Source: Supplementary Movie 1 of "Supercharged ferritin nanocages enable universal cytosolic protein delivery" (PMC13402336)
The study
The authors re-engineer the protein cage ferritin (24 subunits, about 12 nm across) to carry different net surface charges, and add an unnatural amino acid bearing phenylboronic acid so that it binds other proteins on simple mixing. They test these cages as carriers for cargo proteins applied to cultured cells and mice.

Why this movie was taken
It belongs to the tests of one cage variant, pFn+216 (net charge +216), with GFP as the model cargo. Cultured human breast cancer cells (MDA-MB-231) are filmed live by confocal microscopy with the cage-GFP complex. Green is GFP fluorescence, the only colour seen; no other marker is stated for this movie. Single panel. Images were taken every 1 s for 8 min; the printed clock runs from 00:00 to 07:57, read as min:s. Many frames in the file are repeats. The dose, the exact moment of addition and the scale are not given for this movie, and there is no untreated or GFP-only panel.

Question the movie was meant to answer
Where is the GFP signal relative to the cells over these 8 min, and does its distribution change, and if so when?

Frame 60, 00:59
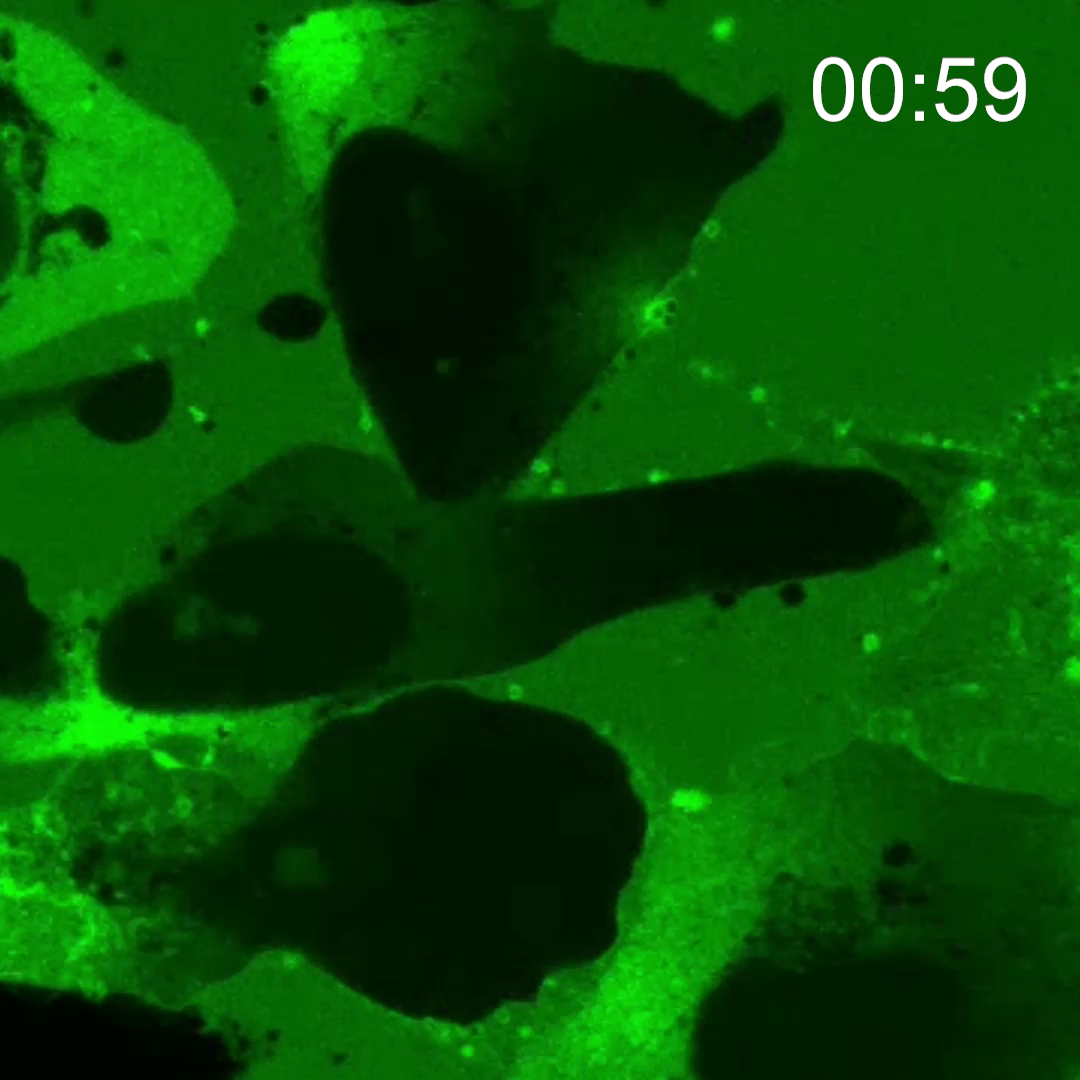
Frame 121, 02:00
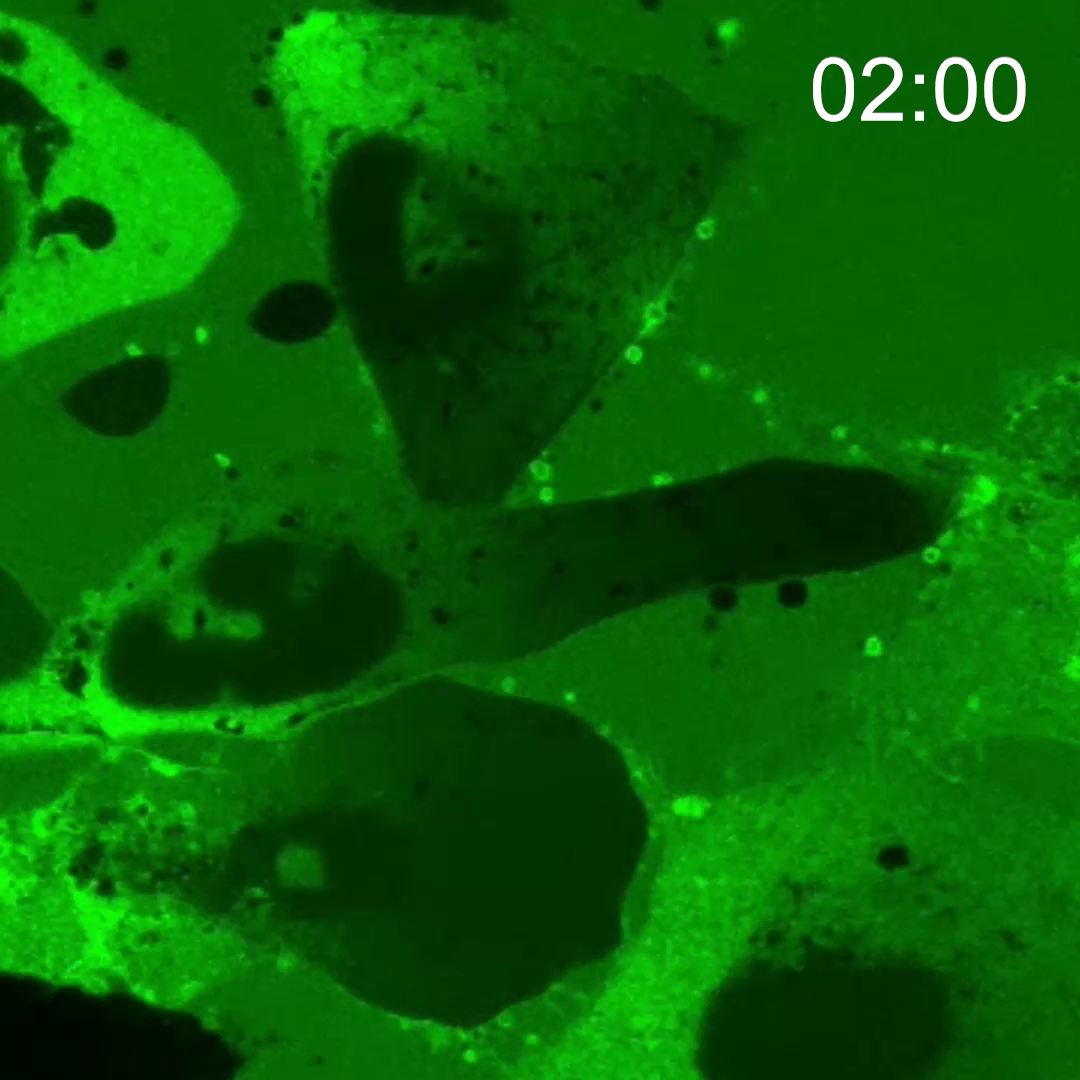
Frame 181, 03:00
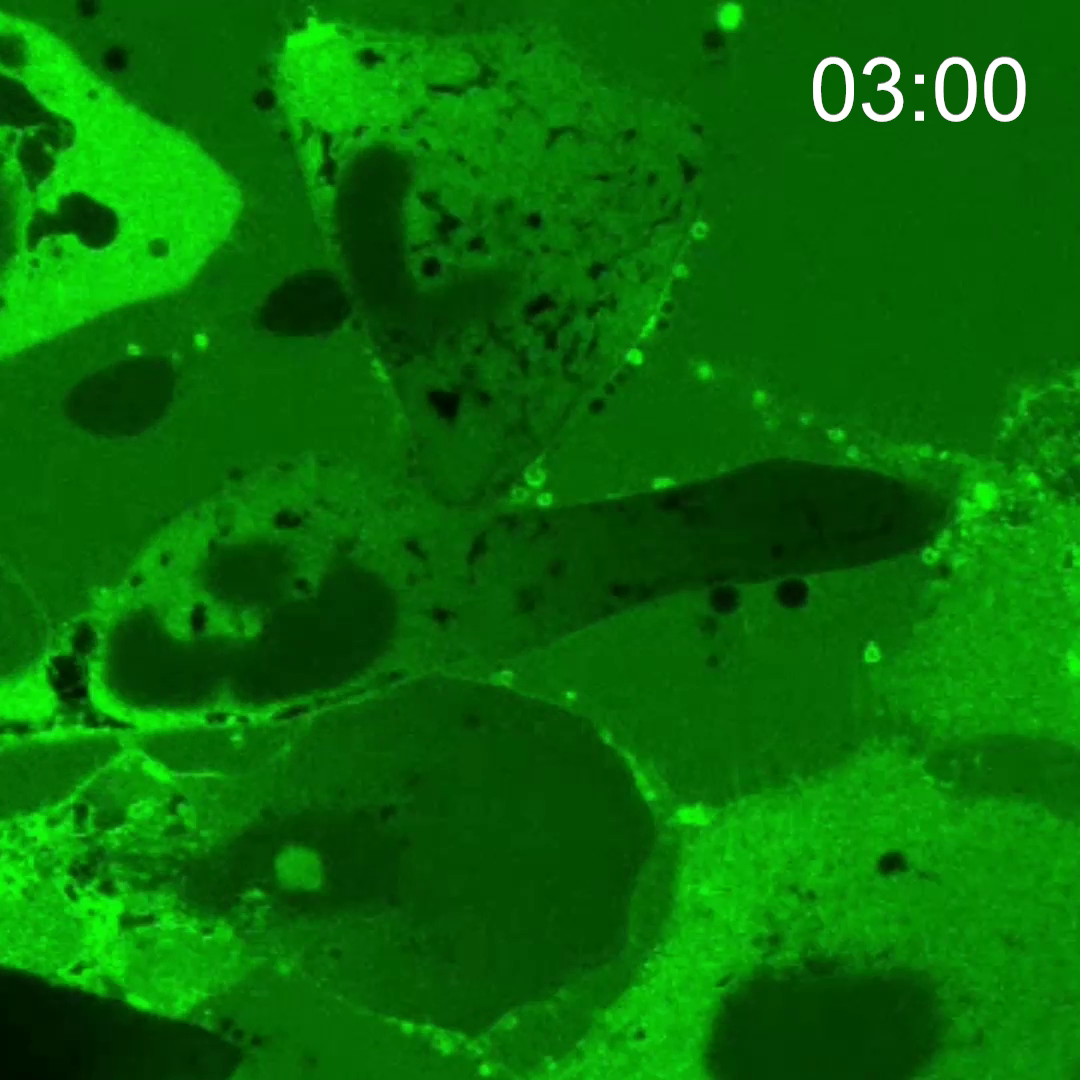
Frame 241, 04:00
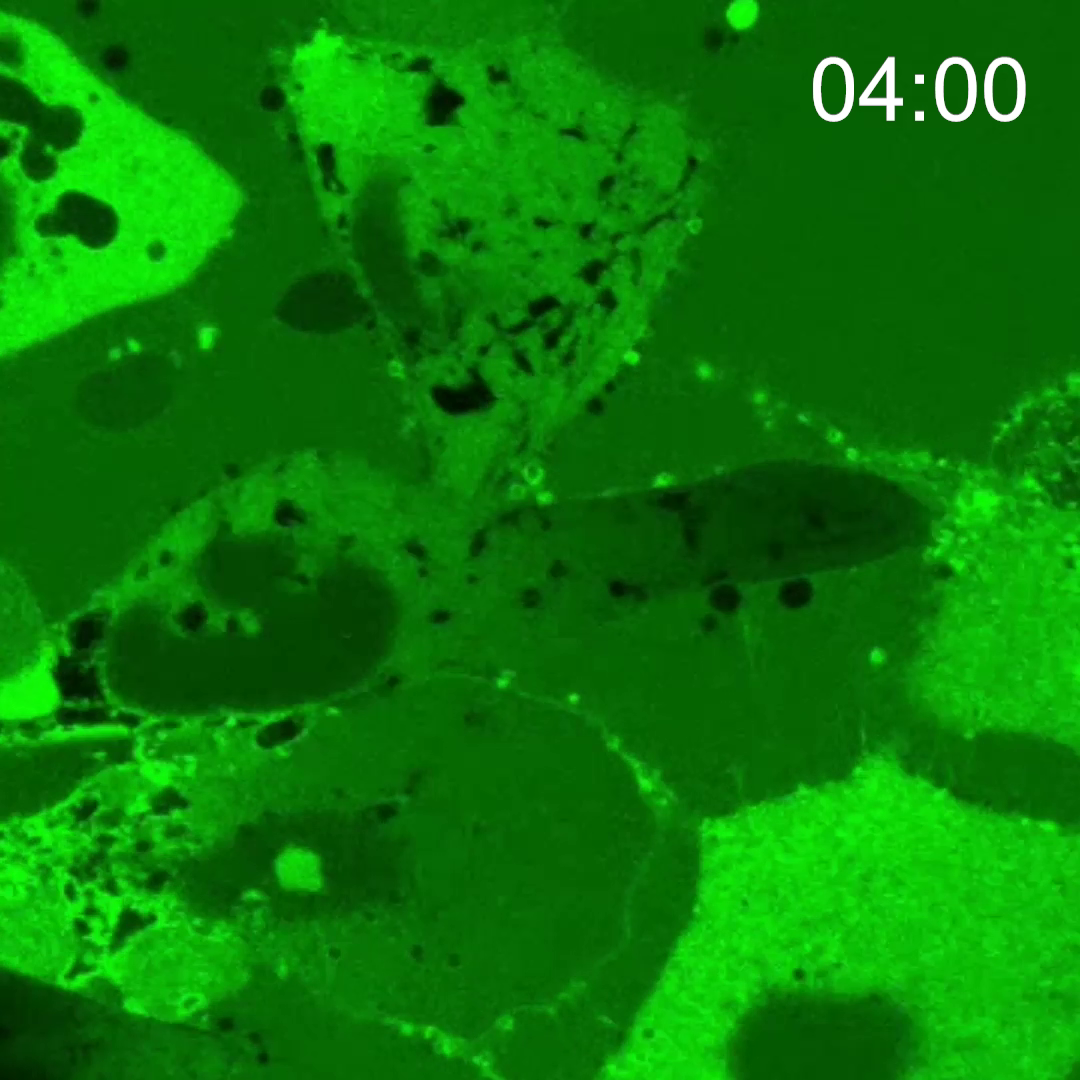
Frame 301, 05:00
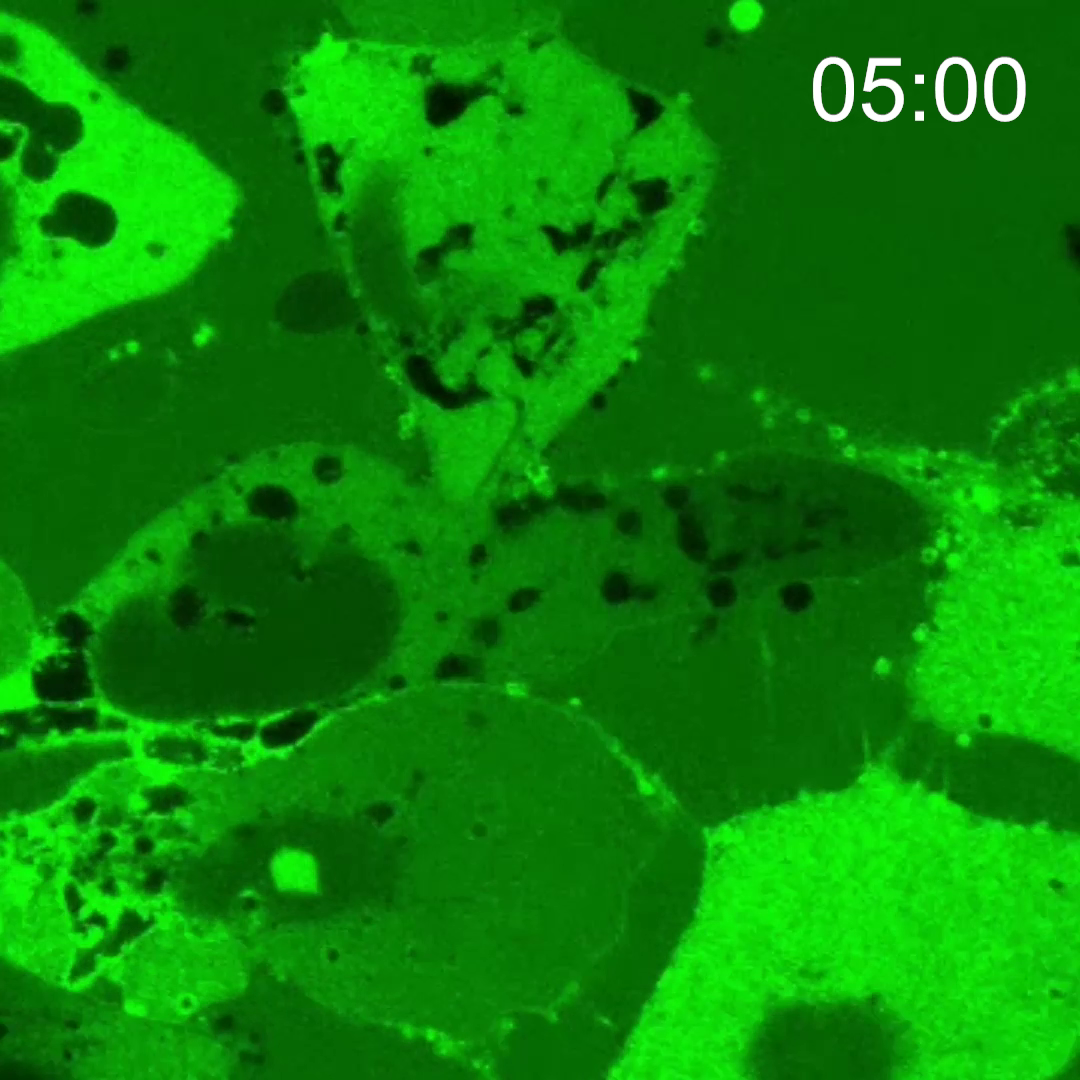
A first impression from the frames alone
Neighbouring blebs differ in permeability: some fill, others exclude the complex throughout. Frames: dark bodies swell in about the first minute. The lower oval lightens without a clear internal gradient, matches the medium near 04:00-05:00 and looks slightly brighter than the medium at the end. The other oval fills more slowly. The two spheres under the arm stay dark to 07:57 although the adjoining arm fills. Inference: if these are blebs, they are small natural permeability assays. Sealed blebs beside leaky cells would mean that binding to membrane is not enough for entry, and that cortex, glycans, tension or rare pores decide it. Even filling suggests membrane-limited entry, unlike the fronts seen in cells.

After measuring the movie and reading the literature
Neighbouring dark bodies fill at very different rates
In one movie of cancer cells bathed in a charged protein carrier with green fluorescent protein, only 1 of 8 small dark bodies followed beside the cells filled completely, while the others filled partly or stayed dark; whether they are blebs, and why they differ, was not tested.

The tests that would settle the interpretation cannot be run here: there is one colour, one plane, no membrane dye and no second movie. What follows is one field.

Beside the MDA-MB-231 cells lie small bodies that start dark in bright cage-GFP medium. I followed eight. One, the lower oval, fills from 0.07 of the medium at f9 to 0.98 at f300 and 1.27 at f474. Four rise in part, among them the upper oval, which slows at 0.72-0.75. Three hardly change: E1 and the two spheres under the middle cell's arm, which go from 0.19-0.25 to 0.35. The spheres' small rise follows the brightening arm (r 0.91-0.93), so it may be blur. Smaller bodies should fill faster, so size does not explain the dark ones. The medium is steady and saturation low, although real images come only about every 9 s. The first reader's observation therefore holds.

The early swelling includes joining of round profiles, which fits blebs or swollen cell processes. The lower oval ends brighter than the medium, like neighbouring cytoplasm, so its contents seem to retain GFP.

Several measurements weaken the stronger reading. Both ovals shrink in the plane as they brighten, the upper by a third. Both jump together near f168-183 (r 0.41, permutation p 0.004), while cells do not and edges stay sharp; a shared connection or a small focus change is possible. The spheres resemble the many vacuoles in these cells, though a bright rim parted the right one from the arm earlier and followed arm vacuoles end brighter. Sealed bleb and vacuole stay close in likelihood. Even interiors do not name the gate, since GFP mixes across such a body in about a second (established knowledge). Cortex, glycans, tension and binding are all untested.

The source paper uses the movie for uptake within 60 s and argues for endocytosis. Supplementary Fig. 10D shows the bodies without comment; Figs 3 and 4 do not show them. The nearest paper I opened reports blebbing and patchy, partly reversible permeabilization by cationic histones; uneven peptide damage is known in plasma membrane vesicles. What remains new is modest: filling curves of single bodies beside live cells under a supercharged cage. A z-stack with membrane dye and a differently coloured inert dextran would tell bleb from vacuole and general leak from cage-specific entry.

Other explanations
1) The two spheres are vacuoles of the arm cell or of a thin sheet below it. For: dark bodies of the same size and darkness abound in cells (arm bodies R 10-20 px, 0.31-0.50 of medium at f300), and bright cytoplasm borders the left sphere by f474. Against: at f91-183 a bright rim separates the right sphere from the darker arm (peak 55 and 73 grey, arm 28-37 and 47-57) with medium below it; arm vacuoles brighten late (0.58-0.79 at f474 in three followed) while the spheres end at 0.33-0.34. About 0.45. 2) Focus or z drift makes the ovals seem to fill. For: shrinking outlines and the shared jump. Against: unchanged sharpness, no jump elsewhere, sharp-bordered overshoot. About 0.15 as the whole cause, more as a part. 3) Filling through a neck from a parent cell, or a connection between the ovals: not excluded, about 0.3. 4) Volume loss concentrates contents of the upper oval: area falls by a third, so it could explain part of the late rise; it also means the plateau is not proof of resealing. 5) Inert debris, oil or air for the spheres: they grow from a faint spot in f1-67, then keep their place; about 0.1. 6) Blur: explains the spheres' small rise, not their darkness.

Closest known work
Nearest opened: PMC12338662 (passages): cationic histones on endothelial cells give blebbing, vesiculation and patchy permeabilization that some cells reverse. Same: polycation, live blebbing, uneven leak. Differs: dyes in cells, no filling curves of separate bodies. PMC10046094 (passages): Transportan 10 on giant plasma membrane vesicles, pores and uneven response; isolated vesicles, small peptide. It cites Skinkle, Levental and Levental 2020 (cell-derived plasma membrane vesicles permeable to hydrophilic macromolecules): title only, not found or opened. PMC7794472 (opened): osmotic and curvature control of octaarginine entry into GUVs. PMC6586354 (opened): toxin-induced blebs, no bleb filling in the passages read. PMC12415194 (abstract only): graded versus all-or-none leakage in synthetic vesicles. PMC3931818 (abstract only): shedding repair after streptolysin O. Left as new: filling curves of single bodies beside live cells under a supercharged cage-GFP complex, in one field.

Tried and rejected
Left-sphere tracking in a check slipped and was replaced. 'ULvac' and 'smallL' slipped and were not used. The first version's claims of an unchanged outline, of at least tenfold difference between blebs and of resealing were dropped: outlines shrink, the tenfold gap needs the spheres to be blebs, and a plateau with shrinkage does not show closing. One exponential does not fit the lower oval over f9-300 (R2 0.84, straight line 0.99). Registration after f300 in a check gave implausible 109-118 px shifts and was ignored. Lower-oval areas at f272-400 are unreliable because contrast with the medium vanishes. Several vacuole tracks in a check drift early and are used only late. Literature search covered open PubMed Central titles and abstracts only.

